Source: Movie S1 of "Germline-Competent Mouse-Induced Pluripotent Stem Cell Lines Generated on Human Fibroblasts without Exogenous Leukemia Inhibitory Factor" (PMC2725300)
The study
The authors introduce human OCT4, SOX2, KLF4 and C-MYC by retrovirus into neural progenitor cells from newborn EGFP-transgenic C57BL/6J mice, culture them on irradiated human foreskin fibroblast feeder cells, and test the identity and differentiation potential of the resulting cell lines.

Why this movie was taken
It is part of the directed differentiation tests, here towards cardiomyocytes, with iPS line 11.1. Embryoid bodies were kept in suspension for six days in DMEM with 10% serum, then plated on gelatin-coated dishes in 15% serum and inspected daily. The movie is a single-panel, live transmitted-light view of such a culture. The blue tint is not described as a marker; the cells carry an EGFP transgene, but no separate fluorescence channel is shown. The day of filming, frame interval and magnification are not stated, and no clock or scale bar is visible in the first and last frames. Many frames of the file are repeats.

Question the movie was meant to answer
Do cells in the plated culture show any spontaneous contractile activity, and if so, where and with what timing?

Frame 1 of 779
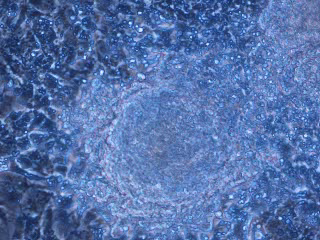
An embryoid body from iPS line 11.1 has attached to the gelatin and spread, and its cells now form a rounded, multilayered mound surrounded by flatter outgrowth. The mound's cells are packed too tightly to tell apart, while a rim of looser cells encircles it; farther out, large flattened cells meet along bright borders, and small refractile bodies among them are probably rounded or dying cells, or lipid droplets. A second dense region lies nearby and may be part of another aggregate.

In pluripotent cell cultures generally, aggregation followed by serum withdraws cells from self-renewal and lets them form derivatives of all three germ layers, including cardiac mesoderm. Immature cardiomyocytes then beat without nerves: membrane pacemaker currents and calcium cycling from the sarcoplasmic reticulum trigger action potentials, calcium entry releases more calcium, and sarcomeres shorten. Gap junctions spread the excitation, so a coupled patch twitches as one and tugs passive neighbours along.

The movie tests whether these reprogrammed neural progenitors can yield such cells. Transmitted light reveals shape, not cardiac identity, so rhythmic, repeated displacement would be the evidence. A single frame cannot show whether any cell is contracting; it establishes only the resting layout against which movement can be judged.

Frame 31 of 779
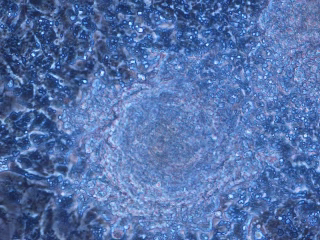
The mound contracts as a unit and then begins to relax, the first sign of contractile activity in this culture. Its cells hold their resting layout through frame 19. By frame 21 the rim has been drawn inward from every side, by roughly 7 to 10% of the mound's radius, and it stays so at frame 26; by frame 31 most of that movement has been undone. The middle hardly moves, displacement grows steadily out to the rim, and the flattened cells beyond are pulled inward too, about half as far as the rim nearby and less with distance. That inward gradient rules out a stage shift or refocusing. The second dense region is only tugged slightly toward the mound and shows no twitch of its own.

Underneath, an action potential probably swept through coupled, immature cardiomyocytes, and calcium reuptake is now letting their sarcomeres lengthen. The graded squeeze suggests contractile cells through the mound, or a contractile rim compressing a passive middle, with the outgrowth stretched as it follows. Tissue around the core brightens as it crowds together. One twitch does not establish rhythm, and other muscle types could also contract, so repetition is the next test.

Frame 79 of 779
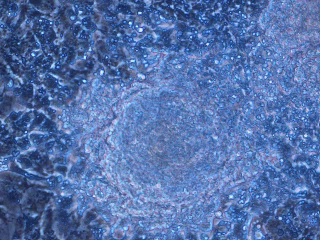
The mound completes its relaxation and then rests, with no second twitch visible through frame 79. Most of the recoil is already over, but about a tenth of the shortening remains near frame 37 and eases away over some 40 further frames, on all sides of the rim at once. The surrounding flattened cells glide back in step with it, while the neighbouring dense region stays almost still.

This return to a stable layout fits an elastic, reversible contraction rather than lasting compaction or cells crawling inward, with a slow, viscous last part. If the contractile cells are cardiomyocytes, this pause is their diastole: calcium has probably been pumped back into the sarcoplasmic reticulum and extruded by sodium–calcium exchange, while pacemaker currents slowly bring the membrane back toward threshold. In immature cardiomyocytes generally, such pauses can be long or irregular.

The quiet stretch spans more frames than the twitch did, but a very brief beat could be missed, and repeated frames with no known interval prevent a rate. Rhythm remains unproven until the mound contracts again.

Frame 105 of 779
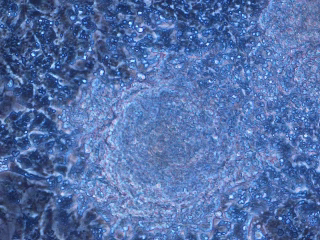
The mound is still at rest: through frame 105 its rim folds and packed core hold their places, and neither the flattened outgrowth nor the neighbouring dense region moves. The pause since the first twitch is now much longer in frames than the twitch itself, and the tissue shows no slow drift inward or outward, so the earlier relaxation left it at a stable mechanical baseline.

If immature cardiomyocytes drove that twitch, their pacemaker cells are probably still below threshold, with slow inward currents and spontaneous calcium release not yet strong enough to fire the coupled patch. That electrical build-up would be invisible in transmitted light, so stillness here does not mean inactivity. A slow or irregular pacemaker and a one-off contraction remain equally possible, and because the file repeats frames, the length of this pause cannot be turned into a beat rate.

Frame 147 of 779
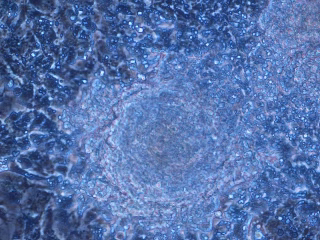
The mound contracts a second time, so the first twitch was not a one-off. Its cells stay at rest through frame 126. By frame 133 the rim blurs, most strongly on the side facing the second dense region and along the lower edge, because tissue there is moving fast during the exposure. By frame 140 the ring has closed around a core that stands out against crowded, brighter tissue, and by frame 147 it has nearly reopened. The flattened outgrowth on the far side is pulled toward the mound as well, about half as far as the rim beside it, and the second dense region still shows no clear beat of its own.

The same tissue shortening in the same inward pattern, then recoiling, fits a coupled patch fired again by its own pacemaker cells, with calcium release and reuptake setting the fast squeeze and recoil. The side that blurs most travels somewhat farther than the opposite rim, which also moves clearly; uneven anchorage or an uneven share of contractile cells could explain the difference. Two beats, roughly 110 file frames apart, give one interval; a third would test regularity. Cardiac identity still needs markers.

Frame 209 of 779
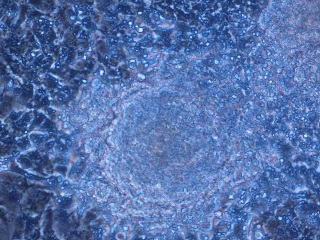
The mound finishes its second relaxation and goes quiet again, repeating the sequence that followed the first twitch: quick squeeze, quick recoil, long rest. The last recoil is small. The rim and the core settle mostly within about ten to twenty frames after frame 147, with a trace of movement fading after that, and then hold their places through frame 209. The flattened outgrowth slides back with the rim over the same stretch, while the second dense region stays almost still.

The mound again shows no lasting compaction, so the beat left its attachments and cell layout intact. Most of the cycle is spent at rest, which would fit a slow pacemaker in a patch of immature cardiomyocytes, its calcium probably already cleared and its membrane drifting back toward threshold.

The lack of a third beat does not yet argue against rhythm: only about 70 frames have passed since the second squeeze, against roughly 110 between the first two. If the interval is regular, the next contraction should come near frame 250.

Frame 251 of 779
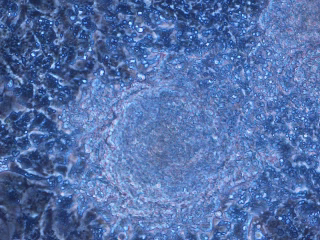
The mound contracts a third time, so its contractions now recur, though not at a fixed interval. Its cells rest through frame 216. At frame 223 the rim smears into streaks pointing toward the core, again strongest on the side facing the second dense region and along the lower edge. By frame 230 the ring has closed; by frame 237 it has largely reopened, and the mound is at rest by frame 251. The flattened outgrowth and second dense region show no beat of their own.

The repeated inward pattern suggests one coupled patch being recruited each time, probably from its own pacemaker cells. This beat came earlier than the frame 250 I predicted: about 90 file frames after the second, against roughly 110 before. Beat-to-beat variation in pacemaker depolarisation or calcium release could explain that, as in other immature cardiomyocytes, but unevenly repeated frames could too. Recurrence strengthens the cardiac reading without proving it.

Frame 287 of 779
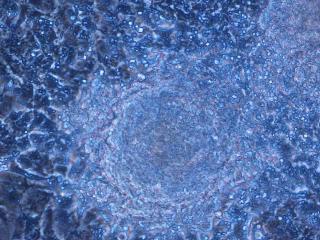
The mound stays in its resting phase: from frame 251 to 287 its rim folds, packed core and the tissue on the side facing the second dense region, which travels farthest in each beat, all hold their places. The recoil after the third contraction was therefore already complete by frame 251, and the mound has again returned to the same layout, so three squeezes have left no visible lasting shortening or torn attachment.

If immature cardiomyocytes drive the beat, their calcium is probably back near its resting level while the pacemaker cells drift toward threshold, which transmitted light cannot show. The quiet is not yet informative about rhythm: only about 57 file frames have passed since the third squeeze, fewer than the roughly 90 and 110 that separated earlier beats. If similar spacing holds, the next should come at about frames 320 to 340; a much longer silence would point to an irregular or failing pacemaker, or to unevenly repeated frames.

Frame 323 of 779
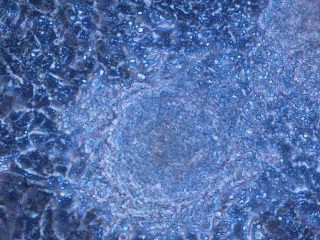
The mound stays relaxed through frame 323, with its rim folds, its core and the mobile side facing the second dense region all holding their places. The flattened cells bordering the rim also keep their outlines, so the resting mound is not visibly pulling on its surroundings any harder than before.

The pause is now about 93 file frames measured from the third squeeze, slightly past the roughly 90 before that beat but still short of the first interval of about 110. The patch is therefore not overdue, and the silence does not yet suggest a failing pacemaker. If immature cardiomyocytes are responsible, they are probably late in diastole, with the membrane nearing threshold, yet no small precursor twitch appears in the mound. That would fit all-or-none recruitment of a coupled patch, though weak or single-cell contractions could escape notice at this resolution.

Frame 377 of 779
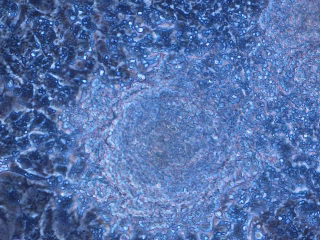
The mound contracts a fourth time, inside the window expected from its earlier spacing, so the pacemaker had not failed. By frame 332 its rim is already drawn in around a core set off by crowded, brighter tissue, and it remains tight at frame 341. By frame 350 the cells have largely recoiled, and from frame 359 to 377 they settle back into their old layout. The side facing the second dense region again travels farthest, while the opposite rim moves about two-thirds to three-quarters as far. Anchorage or the distribution of contractile cells therefore probably differs, modestly but stably, across the mound.

This squeeze follows the third by roughly 108 file frames, close to the first interval of about 110 and longer than the second of about 90. The spacing varies without steadily lengthening or shortening, which would fit a slow, somewhat irregular pacemaker in coupled immature cardiomyocytes, though repeated frames could add to the variation. The neighbouring dense region shows only a slight passive tug, so it is probably uncoupled or lacks contractile cells.

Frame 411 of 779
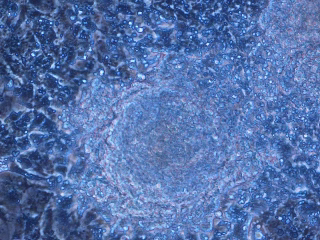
The mound stays relaxed through frame 411. Its rim folds, its packed core and the mobile side facing the second dense region hold the layout they reached after the fourth squeeze, and the flattened cells beyond the rim keep their borders and refractile bodies in place. Four cycles have therefore ended in essentially the same resting shape, as expected if elastic cell contacts and attachments to the gelatin restore the tissue each time its contractile cells let go.

About 75 file frames have passed since that squeeze, less than any earlier interval of roughly 90 to 110, so this silence says nothing yet against the rhythm. If the contractile cells are immature cardiomyocytes, their membranes are probably still drifting toward threshold, a step transmitted light cannot show. Similar spacing would put the fifth contraction at about frames 425 to 445.

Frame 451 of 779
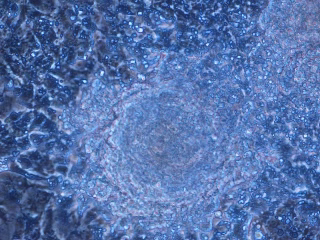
The mound contracts a fifth time, within the window its earlier beats suggested. Its cells rest through frame 431. By frame 433 tissue softens on the side facing the second dense region and along the lower edge as it begins to move, while the opposite rim stays sharper; the file holds that moment to about frame 438. By frame 444 the ring has closed around a compact core, brightened where its tissue crowds together. By frame 451 it has mostly reopened, though faint concentric folds remain, so recoil is not quite complete.

This squeeze follows the fourth by roughly 105 file frames, so the spacing still varies around 90 to 110 with no steady trend. That fits a self-sustaining pacemaker, probably in coupled immature cardiomyocytes, whose calcium is now being cleared. The mobile side's early blur could mean excitation starts there, or only that this tissue travels farther and smears more; these frames cannot separate the two. The second dense region again shows no beat of its own.

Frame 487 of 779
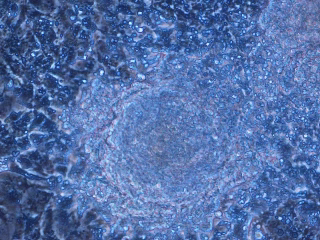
The mound finishes its fifth relaxation and returns to rest. The last recoil is slight: the faint concentric folds inside the rim loosen quickly, so that less than a tenth of the squeeze is left some six frames on, and the remainder fades over a further 20 to 30 frames until the rim and core hold their places near frame 487. The flattened outgrowth eases back with them; the second dense region stays almost still.

Most of the mound's recoil is fast, but a small remainder trails behind, as it did after the first and second squeezes. That tail could reflect the last calcium being cleared from the contractile cells, probably immature cardiomyocytes, or the viscous drag of passive neighbours and matrix settling back. The outgrowth follows the same slow course as the mound, so the two relax as one mechanical piece; shape alone cannot separate the causes.

Only about 43 file frames have passed since the squeeze, so this quiet is expected and says nothing new about rhythm. Spacing like that of the earlier beats would bring the sixth contraction at about frames 535 to 555.

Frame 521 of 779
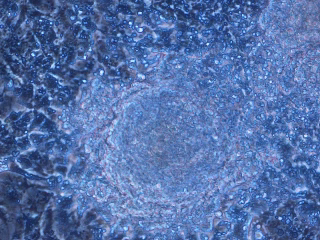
The mound stays at rest through frame 521. Its core and rim folds hold their places, and where the rim meets the flattened outgrowth, the cell borders and the thin strands between cells neither stretch nor slacken. The resting tissue is therefore not building visible tension ahead of its next beat, which fits force that is switched on abruptly by excitation rather than a slow, steady pull by crawling or tonically contracting cells.

About 77 file frames have passed since the fifth squeeze, still short of the shortest earlier interval of roughly 90, so the silence does not count against the rhythm. If immature cardiomyocytes drive it, their pacemaker cells are probably depolarising slowly toward threshold, unseen in transmitted light. The sixth contraction remains expected at about frames 535 to 555.

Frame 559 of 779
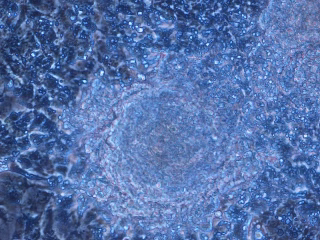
The mound contracts a sixth time, again within the window set by its earlier beats. Its cells rest through frame 545. By frame 547 the ring is already most of the way in, near frame 551 it is tightest around a core set off by crowded, brighter tissue, and by frame 559 it has mostly reopened, with faint folds still present inside the rim on the side facing the second dense region. The opposite rim again moves clearly but less far, and neither the flattened outgrowth, which is pulled along, nor the second dense region beats by itself.

This squeeze comes about 108 file frames after the fifth, so the spacing still shows no steady drift. That steadiness, the same mildly lopsided shortening and a nearly constant depth of squeeze fit one pacemaker repeatedly recruiting the same coupled patch, probably immature cardiomyocytes now clearing calcium. Six recurring beats make random twitching unlikely, but the cells' identity still needs markers.

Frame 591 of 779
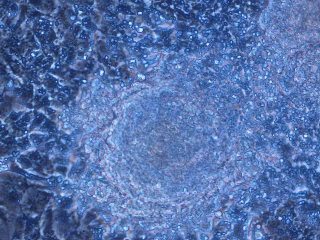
The mound completes its sixth relaxation and returns to rest. Only a slight recoil remains after frame 559: the faint folds inside the rim, on the side facing the second dense region, loosen within about ten frames, and the rim and core then hold their places through frame 591. On the opposite rim, the narrow clefts between folds keep their shape. Cells there are not visibly changing neighbours or pulling apart, so the tissue deforms elastically without remodelling on this timescale.

If immature cardiomyocytes drive the beat, calcium reuptake and extrusion have probably released their sarcomeres, and the pacemaker is recharging unseen. About 40 to 50 file frames have passed since the squeeze, well short of any earlier interval, so this silence adds nothing about rhythm. Similar spacing would bring the seventh contraction at about frames 630 to 665.

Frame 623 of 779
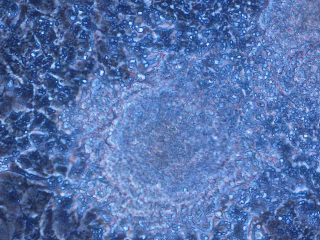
The mound rests through about frame 618, and its seventh contraction is probably just starting at frame 623. Until then its rim folds and core hold their places. At frame 623 fine texture softens along the lower rim and parts of the core, while the flattened outgrowth stays sharp. A loss of detail confined to the mound fits tissue beginning to move better than a focus change, and similar softening came just before the ring closed in earlier beats. The ring has not yet drawn in, though, so compression could still explain so slight a change.

If this is a beat, the pacemaker has probably just fired and calcium is rising in the coupled cells, likely immature cardiomyocytes, before they have shortened much. The squeeze should then peak near frame 630, at the early edge of the expected window; a mound still open and sharp there would show this was a false start.

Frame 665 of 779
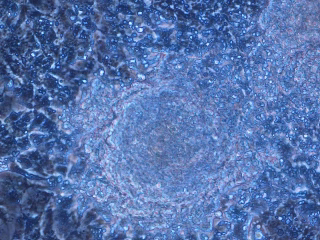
The mound contracts a seventh time, confirming that the softening at frame 623 was the start of a beat. By frame 630 its ring has closed around a compact core, and the fold on the side away from the second dense region is drawn inward as well, though less far than the facing side. Darker furrows stand out along the lower outer rim at this peak, as they did in earlier squeezes, probably where less contractile tissue is stretched or buckled by the pull. By frame 637 the mound has largely reopened, and after a slight remaining recoil it rests through frame 665. The nearby outgrowth is drawn in and released with the rim, and neither it nor the second dense region shows a beat of its own.

This squeeze came only about 75 to 80 file frames after the sixth, the shortest interval yet, but it is as deep as the others, which fits all-or-none recruitment of the patch. If immature cardiomyocytes drive it, their pacemaker may have reached threshold sooner this time, but unevenly repeated frames could also explain it, and one short interval does not show acceleration. The rhythm is therefore recurrent but variable.

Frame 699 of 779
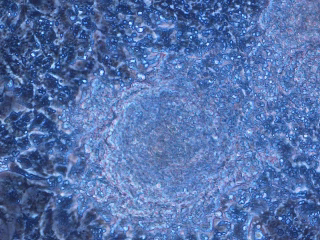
The mound stays relaxed through frame 699. The tissue on its mobile side, facing the second dense region and along the lower edge, keeps the same folds and small bright cells in place, as do the core and the flattened outgrowth. The furrows that darkened along the lower outer rim at the seventh peak have not persisted, so that deformation was elastic like the rest of the squeeze.

About 69 file frames have passed since that squeeze, still less than any earlier interval, the shortest being roughly 75 to 80. The short seventh interval has therefore not turned into a rapid run of beats, and no early extra twitch is visible. If immature cardiomyocytes drive the mound, their pacemaker cells are probably still depolarising toward threshold, unseen in transmitted light. Spacing like that of the earlier beats would bring the eighth contraction at about frames 707 to 740.

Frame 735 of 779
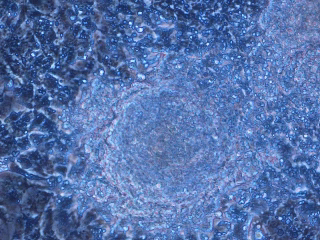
The mound stays relaxed through frame 735, with no eighth contraction yet. Its rim folds, its core and the mobile tissue facing the second dense region hold their places throughout, and the flattened outgrowth and second dense region stay still too. Earlier squeezes and recoils spread over roughly 15 to 20 frames, so a full-sized beat is unlikely to have slipped by unseen, though a weak one could have.

About 105 file frames have now passed since the seventh squeeze, near the longest interval so far (about 110), and the short seventh interval has been followed by a longer pause. This argues against steady acceleration and fits a pacemaker whose time to threshold varies from beat to beat, although unevenly repeated frames could do the same. If immature cardiomyocytes drive the mound, they are probably late in diastole. A contraction soon would keep the known spacing; silence well past frame 740 would be the longest pause in the movie.

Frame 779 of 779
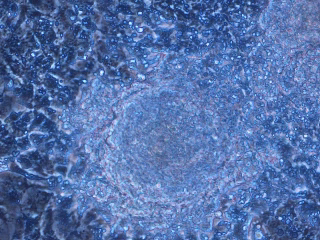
The mound contracts an eighth time, ending the pause before it became unusually long. By frame 742 its ring has closed around a compact core ringed by crowded, brighter tissue, drawn in farthest on the side facing the second dense region and along the lower edge. By frame 751 most of the squeeze has been undone, with faint concentric folds remaining; from frame 757 to the end the last few per cent fade as the mound returns nearly to its original layout.

This squeeze follows the seventh by roughly 116 file frames, about as long as the longest earlier interval, so the short seventh interval was variation and not acceleration. Across the movie, one patch contracts spontaneously about every 100 file frames, with brief squeezes of almost constant depth and long rests, while the second dense region never visibly beats by itself. That pattern fits coupled immature cardiomyocytes sharing a slow, slightly irregular pacemaker, probably cycling calcium with each beat. Confirming it would take cardiac markers or calcium and voltage recordings, and a true rate needs the frame interval.

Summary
In this plated embryoid body from iPS line 11.1, one mound of cells contracts spontaneously, recoils and rests, eight times. The squeezes rise near frames 21, 135, 225, 333, 439, 547, 625 and 741, with the first motion blur up to six frames earlier. Intervals run from about 78 to 116 file frames and average 103. Each time the rim moves inward from all sides by roughly 7 to 10% of the mound's radius, the tissue around the core crowds and brightens, and about nine-tenths of the shortening is undone within 12 to 16 frames. A small remainder fades over the next 40 to 60. The tissue otherwise rests, and before each new beat it is back within about 2% of an excursion of its earlier layout. The deformation is therefore largely elastic, with a slow viscous part.

In mouse stem-cell-derived cardiomyocytes, spontaneous beating needs L-type calcium channels and sodium–calcium exchange and is modulated by store calcium release and pacemaker current [PMC6042741]; gap junctions generally spread the excitation, and sarcomeres shorten until calcium is removed. That mechanism probably drives this mound, but transmitted light shows only movement. The neighbouring dense region shows no beat of its own, so it is probably uncoupled or non-contractile.

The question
Yes: the culture shows spontaneous, recurrent contraction. The movie answers this clearly for occurrence and place, but only partly for timing. The activity centres on the rounded mound, with the largest excursions on the side facing the second dense region and along the lower edge. Frames 21 to 31, 131 to 147, 221 to 237, 332 to 350, 433 to 451, 547 to 559, 621 to 637 and 739 to 751 show the squeezes and fast recoils. Contraction recurs but is not strictly regular: successive intervals are about 114, 90, 108, 106, 108, 78 and 116 frames. A rate in beats per minute cannot be given, because the frame interval is unknown and frames repeat. In another mouse iPS line, beating areas appeared in embryoid bodies on days 8 to 9 [PMC4445302], so such activity is expected of cardiac differentiation; the motion supports that fate without proving it.

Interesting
First, the timing varies but the squeeze hardly does. Rim shortening differs by only about 6% between beats, even after the 78-frame interval, and rises on all sides together at the file's resolution. This fits all-or-none recruitment of one coupled patch. The two short intervals could mean a second pacemaker site, early calcium release or unevenly repeated frames; with seven intervals I have little confidence in separate groups. Long timestamped recordings with calcium or voltage imaging would test it.

Second, the mound pulls on tissue outside it. The outgrowth near the rim moves inward at every beat, about half as far as the rim beside it, and the pull fades with distance; even the second dense region is tugged slightly toward the mound. I am sure of the movement, and its smooth decay suggests passive cells, but does not prove it. Calcium imaging with traction-force microscopy would separate pulling from pulled cells.

Third, shortening is mildly lopsided: the rim away from the second dense region moves about two-thirds to three-quarters as far and recoils slightly later. Uneven anchorage or muscle distribution could explain this. The slow tail of recoil appears in mound and outgrowth alike, as slow calcium removal or viscous drag would produce. I am confident of both features, less of their causes. Troponin and adhesion staining of this mound, plus calcium imaging, would help.

